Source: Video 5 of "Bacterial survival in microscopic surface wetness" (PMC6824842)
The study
The authors let bacteria in diluted M9 minimal medium dry on glass-bottom wells at controlled temperature and humidity, as a simplified model of the microscopic wetness on plant leaves. They then examine the liquid left on the surface, how cells are arranged in it, and whether cells are alive.

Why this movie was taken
It accompanies the live/dead staining as a separate check on the state of the cells. Pseudomonas fluorescens (the strain studied in depth is A506, a leaf-surface strain tagged with YFP) was put through the standard drying experiment (28 °C, 85% relative humidity), then kept at 95% relative humidity for 48 h before filming. Single greyscale panel, apparently bright field (the caption does not say); no fluorescence is shown. The rounded outlines are microdroplets of liquid and the small specks inside them are mostly bacterial cells. Plays at real-time speed; no clock is printed. Scale bar 20 µm.

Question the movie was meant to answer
After drying and a period at high humidity, do cells within microdroplets show any visible activity, and if so, what kind and where?

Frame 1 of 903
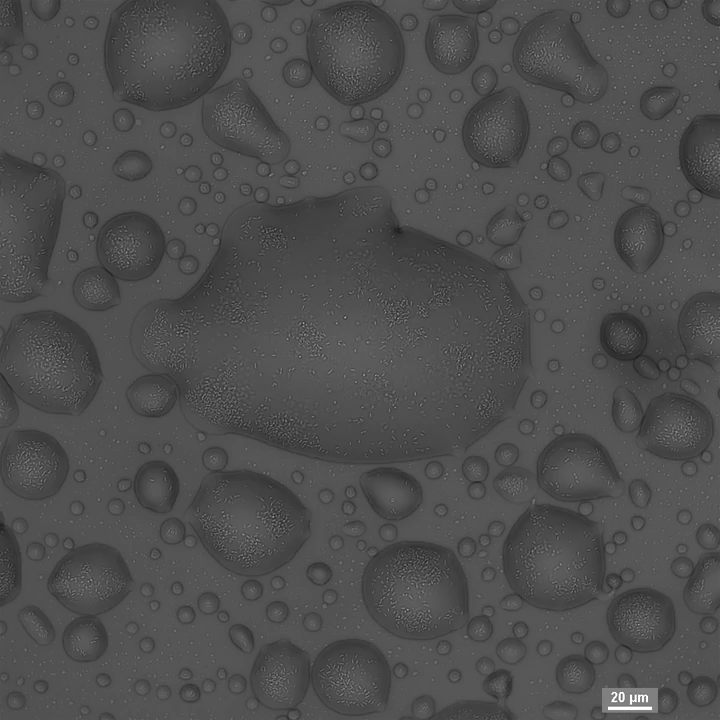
Pseudomonas fluorescens, a rod-shaped leaf bacterium, is sitting here in the liquid that survives apparent drying. As M9 medium evaporates, its salts become concentrated, and because they are hygroscopic they hold water at high humidity, leaving thin microdroplets instead of a dry surface. Two days at 95% humidity should have kept these droplets hydrated, and probably more dilute than at 85%, though still saltier than the starting medium.

Each droplet is a separate habitat with its own water, nutrients and neighbours. The largest, roughly 175 µm across, holds hundreds of rods or more, both in dense patches and as scattered single cells. Droplets tens of micrometres wide are also well populated, while many of those under about 10 µm seem to hold few cells or none. The patches could come from surface attachment and growth before drying, or from cells gathered as the liquid retreated; in the study's framework, water tends to be retained around such aggregates.

P. fluorescens normally swims with polar flagella driven by the ion gradient across its membrane, so sustained directed swimming would show that cells are energised. The rods look intact, but one frame cannot separate live from dead cells, or swimming from Brownian jiggling. Lack of movement would not prove death, since attached or osmotically stressed cells may stay still.

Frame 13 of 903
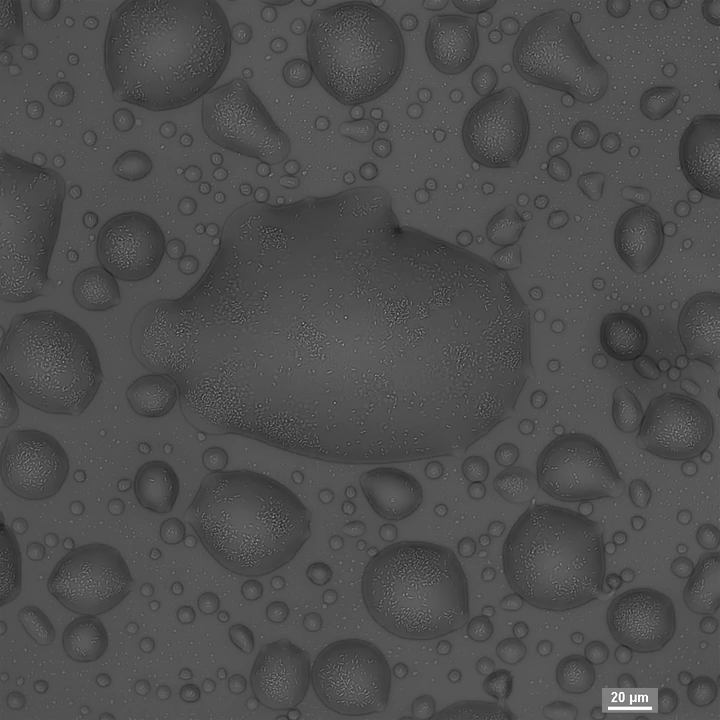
Some P. fluorescens cells are already swimming, even in this interval of probably about 0.4 s. In the open liquid of the largest droplet one rod runs about 4.5 µm past neighbours that stay put, roughly 11 µm/s, and others advance 3–5 µm there and in smaller droplets. Diffusion would move a free rod only about half a micrometre to a micrometre in this time, so these steps are best explained by flagellar propulsion. Swimming cells have drying-surviving membranes that still hold the ion gradient driving the motor.

The community divides by location. About three quarters of rods in the dense patches of the largest droplet look unchanged, probably attached to the glass or one another, whereas about a third of the sparse rods between patches have clearly moved or turned. Many of those shift only slightly, which thermal jiggling could produce, so not every mobile cell need be swimming. In several smaller crowded droplets virtually every rod stays still, which says little about whether they live.

The droplets keep their edges and do not merge, and cells move while close neighbours stay fixed, so evaporation, bulk flow and stage drift do not explain the runs.

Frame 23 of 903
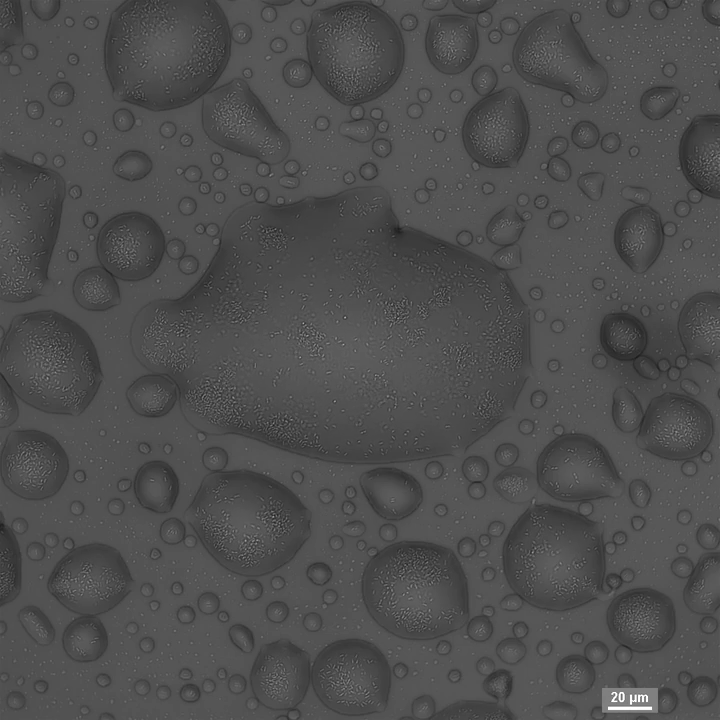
A minority of P. fluorescens goes on swimming while most of the population holds still over these ten frames, probably about a third of a second. The rod that was crossing the open liquid of the largest droplet covers nearly 5 µm more, about 14 µm/s, and a cell in a neighbouring sparsely filled droplet about 50 µm across continues its own run at about 9 µm/s. Each keeps its direction for several frames, which separates propulsion from the back-and-forth steps of thermal motion.

More than four fifths of rods in the dense patches, and nearly nine tenths in the neighbouring two-patch droplet, keep their positions and orientations. That supports their being held by the glass, by each other or by the confining liquid. The swimmers are slower than pseudomonads in ordinary medium: P. putida averages about 32 µm/s there and 6–11 µm/s when the liquid is thickened (PMC9765564). Salty, viscous liquid, nearby surfaces or a weakened motor could all slow these cells, and the movie does not tell which.

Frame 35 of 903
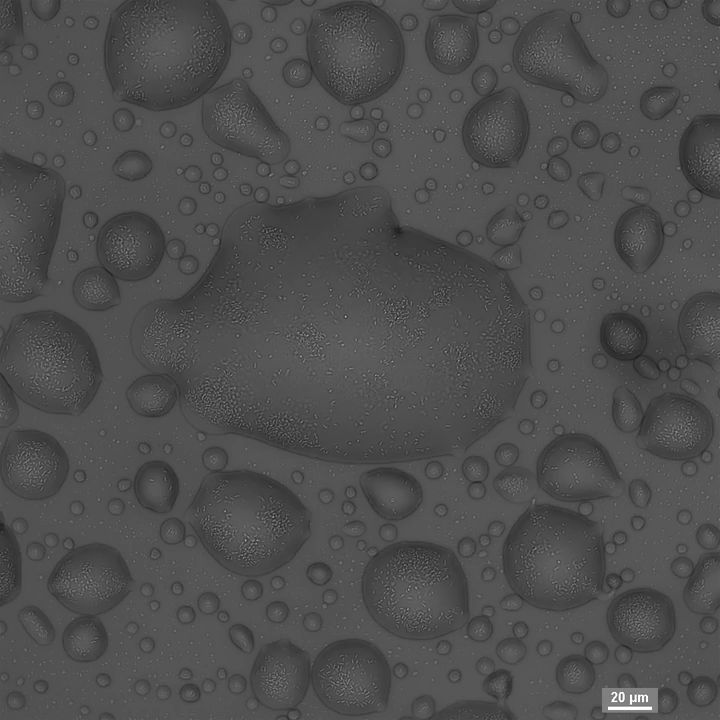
Free P. fluorescens cells keep swimming in several separate droplets at once, so motility is not peculiar to the largest. Over these twelve frames, probably 0.4 s, one rod in a smaller crowded droplet runs about 4 µm and another in the sparse droplet about 50 µm across covers 3–4 µm, about 9–11 µm/s. Their directions differ, which no shared drift or flow would give.

In the largest droplet, about two fifths of the sparse rods between patches have moved or turned, whereas three quarters of those in the patches look the same. Sharply defined rods close to the movers stay fixed, so a change of focus is not the cause. The liquid is probably deepest in the open interior, leaving cells room to move up and down as well as sideways, and some specks gain or lose sharpness as they travel.

Many of the loose cells only rock or shift in place, which Brownian movement or a cell tethered at one pole could produce. The sustained runs are therefore the evidence that cells are energised; the rocking is not.

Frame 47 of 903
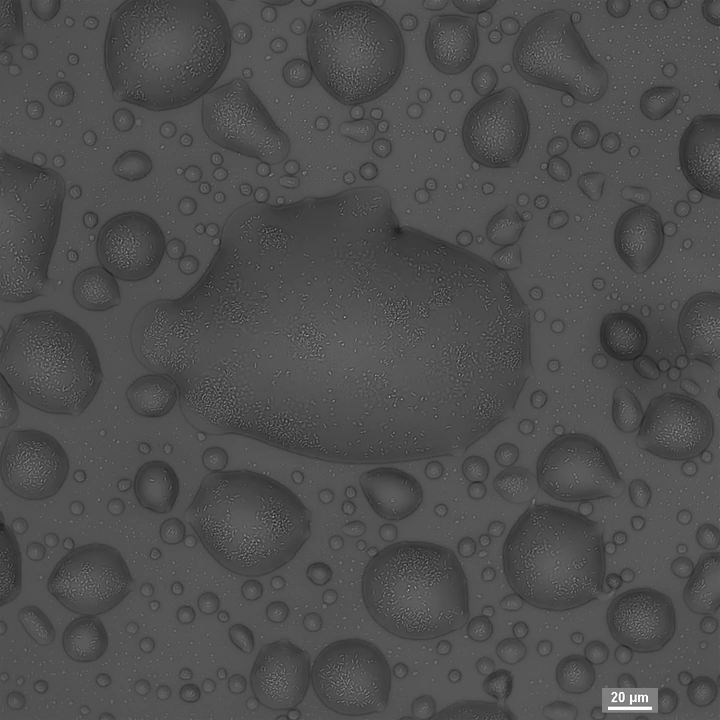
Swimming P. fluorescens can now be followed over whole runs, probably about a second and a half into the movie. The rod in the sparse droplet about 50 µm across has been travelling since the start, some 12 µm at about 8 µm/s, and during this interval it covers another 3 µm. Other cells in the largest droplet and in a well-populated neighbour about 55 µm across advance 3–4 µm. A free rod would diffuse only about a micrometre in a second and a half, so self-propulsion is the best explanation for runs this long.

The rods in the dense patches mostly stay as they are, about three quarters unchanged, and those in the two-patch droplet even more so. Adhesion or confinement probably holds them. Among the sparse rods of the largest droplet, over half of those present at the start no longer look as they did there, some having swum off and others having turned or drifted.

Motion shows that at least some cells kept working membranes and flagella. Stillness does not show that the others are dead.

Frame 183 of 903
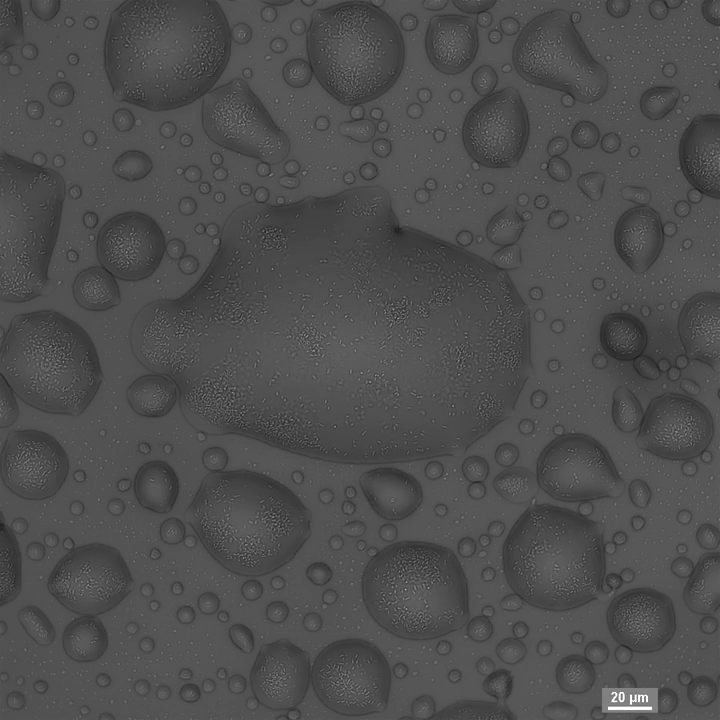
Over probably four to five seconds, P. fluorescens swims through many droplets and the loose population of the largest is largely rearranged. One rod leaves the fringe of a cell cluster there and travels 17 µm in under three seconds, about 6–7 µm/s, while rods beside its path stay put. Dozens of other run segments of several micrometres or more are traced over this interval, curving and pointing in different directions. Thermal motion could carry a rod only 2–3 µm in the same time.

A droplet about 27 µm across gives a particularly clean case: its few other rods are fixed while a single cell wanders out, goes to the edge, fades and reappears travelling away from it. Swimmers also cross the large droplet cut off by the field edge. Room to swim therefore does not require the largest pool.

About 70% of sparse rods in the largest droplet have moved, turned or left, against about a sixth of patch rods. Many rods in the patches and in the two-patch droplet also sway without leaving, so they are probably loosely held rather than cemented. Some crowded droplets about 30–35 µm across remain almost completely still. Droplet outlines do not change.

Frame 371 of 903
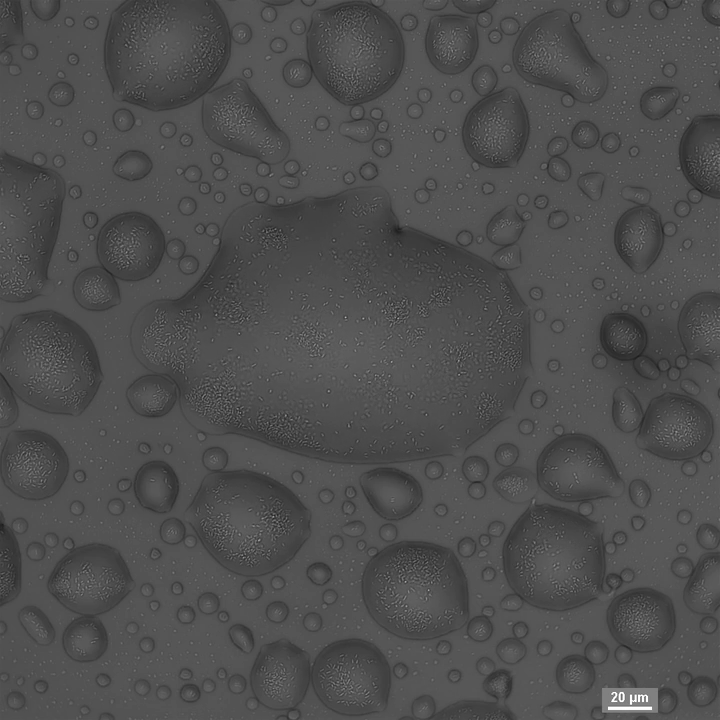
P. fluorescens swimming continues undiminished for probably another six seconds, in the largest droplet and in many around it. In the sparse droplet about 50 µm across, one cell travels 15 µm in 1.7 s and another crosses 13 µm in 1.5 s, both near 9 µm/s, among rods that stay where they were. In the largest droplet, runs of 14 µm or more pass between the patches. These paths are long, smooth and differently directed, so they are swimming, not drift of the liquid or diffusion, which would spread a free rod by only about 3 µm.

Swimmers often curve and some turn sharply, as flagellated cells do when they meet a surface or reorient, though which of these happens here cannot be told. A lone swimmer in a droplet about 34 µm across bends its course near the edge and stays inside: the droplet boundary is a wall for it.

Between the swimmers, many rods rock or pivot without going anywhere, and rather over half of those in the patches of the largest droplet look unchanged. The patches keep their outlines, so there is no visible mass dispersal. Growth would be too slow to see.

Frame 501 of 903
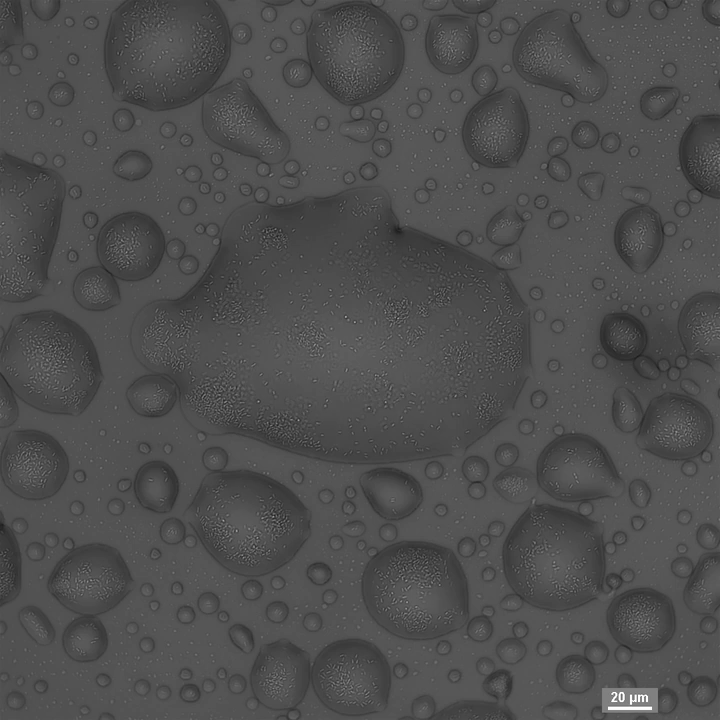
The *P. fluorescens* community keeps three groups side by side, about 17 seconds in: swimmers, rods that sway in place, and rods that do not move. In a well-populated droplet about 55 µm across, a swimmer sweeps some 14 µm in about two seconds, and others there curve between crowded neighbours. In the sparse droplet about 50 µm across, a cell comes off the rim and crosses the interior, while in one about 34 µm across a lone swimmer loops back on itself. Such turns keep cells inside a space only ten to twenty body lengths wide.

Nearly three fifths of rods in the patches of the largest droplet look unchanged over this interval, and more than four fifths in some neighbouring droplets. In the 55 µm droplet barely a quarter do. The mobile share therefore differs strongly from droplet to droplet, even between neighbours of similar size, so something besides size, such as attachment, depth or local survival, probably sets it.

Swimmers do not visibly collect at patches or the droplet edge, so there is no sign of chemotactic gathering.

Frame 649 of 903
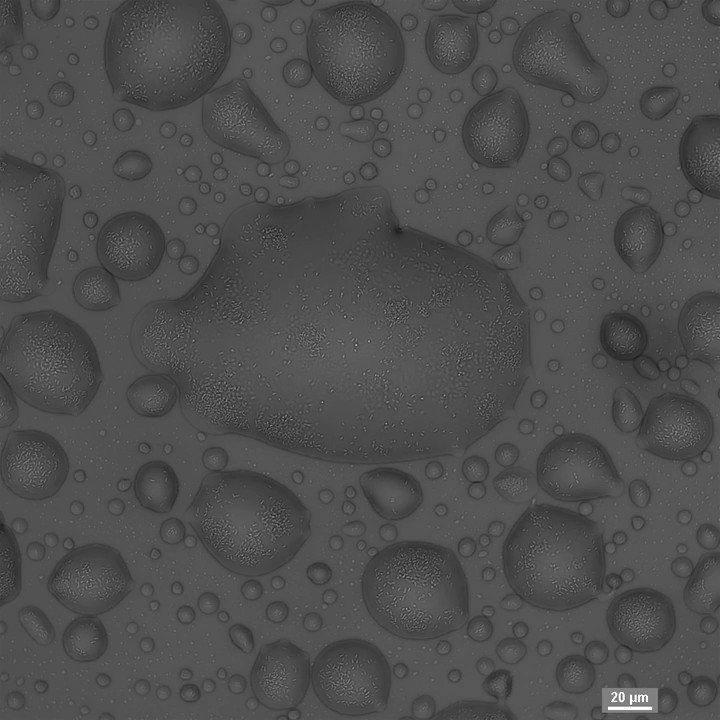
*P. fluorescens* cells swim past and between attached neighbours over what is probably another five seconds. In the largest droplet one rod skirts a dense patch and crosses the gap to the next, 16 µm in just under two seconds, about 9 µm/s, while the patch keeps its arrangement. Other runs of about 15 µm lie in the open interior and along the lower margin. Diffusion would give only 2–3 µm, so the swimmers remain the clear sign of energised cells.

The proportions are steady: about half the patch rods of the largest droplet look unchanged, about three fifths of its sparse rods have moved or turned, and the patches neither empty nor visibly grow. Rods in the two-patch droplet sway too, with about half unchanged, and only a few short runs can be traced there so far. Crowding or attachment may limit them.

Two crowded droplets about 32–36 µm across still show almost no movement. Their cells may be dead, dormant, firmly attached or caught in liquid too shallow to swim in, and bright field cannot choose between these.

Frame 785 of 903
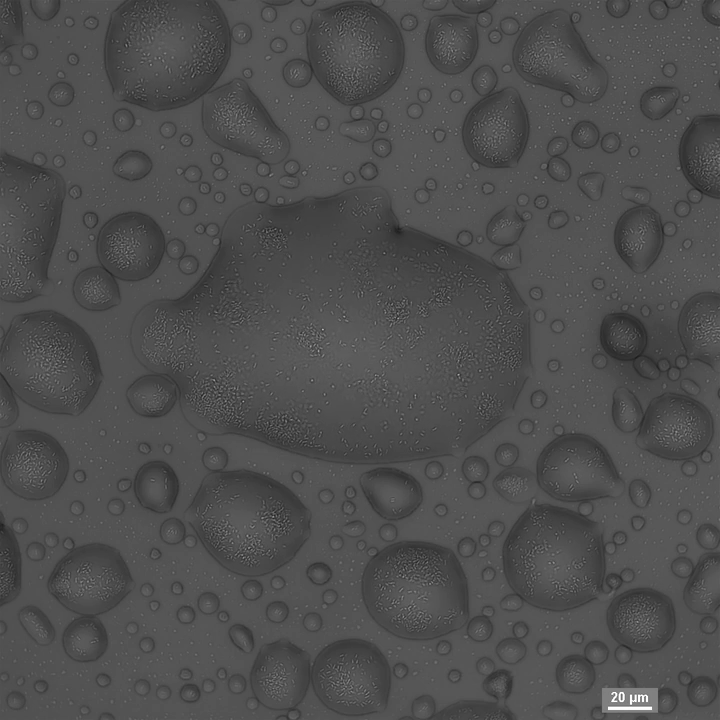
Some *P. fluorescens* cells sustain swimming about 26 seconds into the movie, with no sign of tiring. In a droplet about 34 µm across, a cell runs some 14 µm from the interior to the edge in about 1.6 s, around 9–10 µm/s, past rods that stay in place. A swimmer in the sparse droplet about 50 µm across covers a similar distance, and in the largest droplet a cell appears to follow the lower margin for roughly 30 µm.

To keep this up, these cells must be maintaining the ion gradient that turns their flagella, after drying and two days in salty liquid. In P. aeruginosa that gradient is the proton motive force (PMC9765564); for this strain it is an inference. A brief disturbance at the start of filming could not account for runs throughout.

Many patch rods again sway without leaving, and two crowded droplets about 32–36 µm across remain almost wholly still. Swimming in a droplet of that same size shows that a small droplet need not be too shallow or too salty for motility, so the still ones need another explanation, perhaps firm attachment or poorer survival.

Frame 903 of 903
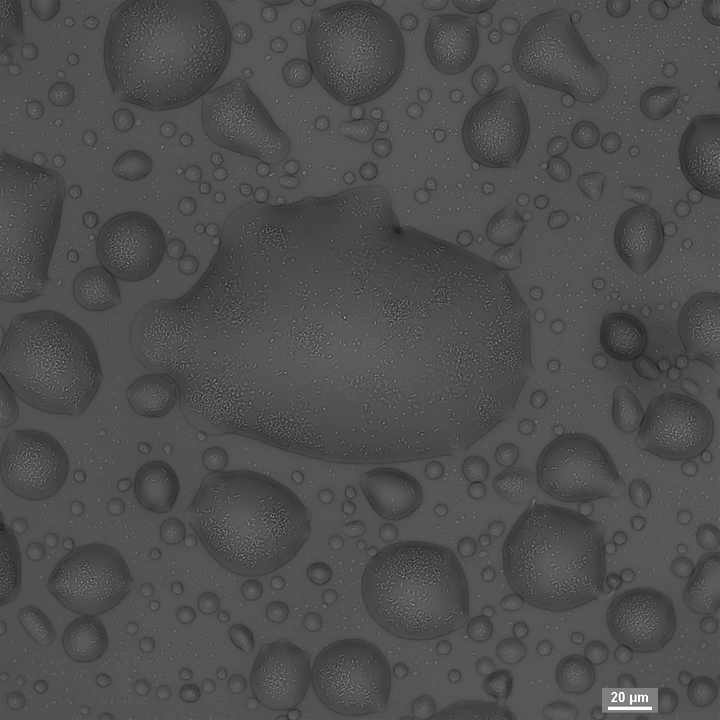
*P. fluorescens* is still swimming when the movie ends, probably about 30 seconds after filming began. In the largest droplet one rod moves about 18 µm in the last three seconds and another about 15 µm near the lower margin, each at 5–6 µm/s, while the patches beside them keep their outlines. Swimmers are also under way in several smaller droplets. About two thirds of the sparse rods in the largest droplet have moved or turned since frame 785.

Other cells are active in a weaker sense. Some rods switch between elongated and compact, bright outlines without travelling, as they would if held at one pole and tipping upright; this could be flagellar wobble or thermal rocking, and cells moving up or down through focus would look similar.

Patches and droplet edges show no flow, merging or mass dispersal. The droplets therefore end as they began: separate pools holding swimmers, swaying cells and fixed cells together. The swimmers are alive and energised after drying and two humid days; the stationary cells may be living or dead.

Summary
Hygroscopic salts from the M9 medium probably keep droplets wet after apparent drying, giving *P. fluorescens* separate liquid habitats. The clock and speeds below assume about 30 frames per second. Droplet outlines and dense patches kept their shape for the whole movie, about 30 s.

Cells swam from the first frames to the last. Directed runs were typically 6–15 µm and up to about 18 µm in clear cases, mostly at about 4–11 µm/s, curving and pointing in different directions beside fixed neighbours. They occurred in the largest droplet, roughly 180 µm across, and in more than a dozen others down to about 20 µm across.

Around the swimmers, many rods swayed or pivoted in place and others did not move at all. In the largest droplet over half of patch rods looked unchanged over each 4–6 s interval, while about 60–70% of sparse rods had moved or turned. In the large droplet cut off by the field edge, the wandering and brief curved traces of the kymograph are partly swimmers crossing the line, and swimming there continued after frame 650.

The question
Yes. After drying and 48 h at 95% humidity, some cells within microdroplets swim, so they are alive and energised. The motion is too far and too persistent for Brownian movement (about 1 µm in a second), and too local and varied in direction for flow, drift or refocusing. Clear examples are frames 1–51, 207–259 and 699–747 in smaller droplets, and 89–171 and 505–561 in the largest.

Swimmers are a minority, seen mostly in open liquid between patches. Swaying in place is common, and could be tethered flagellar wobble or thermal rocking. Some crowded droplets show almost no movement. The still cells may be alive or dead.

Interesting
1. Droplets differ strongly in mobility, and size alone does not explain it. Two crowded droplets about 32–36 µm across keep over 90% of rods unchanged, yet a 34 µm droplet holds a swimmer and a 43 µm one has fewer than half its rods unchanged. Survival, attachment or depth may vary by droplet. Fairly confident of the difference, unsure of the cause. Combine tracking with live/dead stain and droplet height.

2. Swimmers are slow. P. putida averages about 32 µm/s in ordinary medium and 6–11 µm/s in thickened liquid (PMC9765564), close to the range here. Viscous brine, nearby surfaces or a weakened ion gradient could be responsible. Moderate confidence, because the frame rate is assumed and paths are seen only in projection. Measure speed while stepping humidity, with beads reporting viscosity.

3. Some rods stay mobile without leaving. A loose pair in a sparse droplet about 50 µm across turned about itself for the whole movie, wandering roughly half a micrometre, ten times more than a fixed rod nearby. It may be weakly tethered or linked. Low confidence about the cause. Compare with a non-flagellated mutant, or dissipate the proton gradient: active wobble should fall to thermal levels.

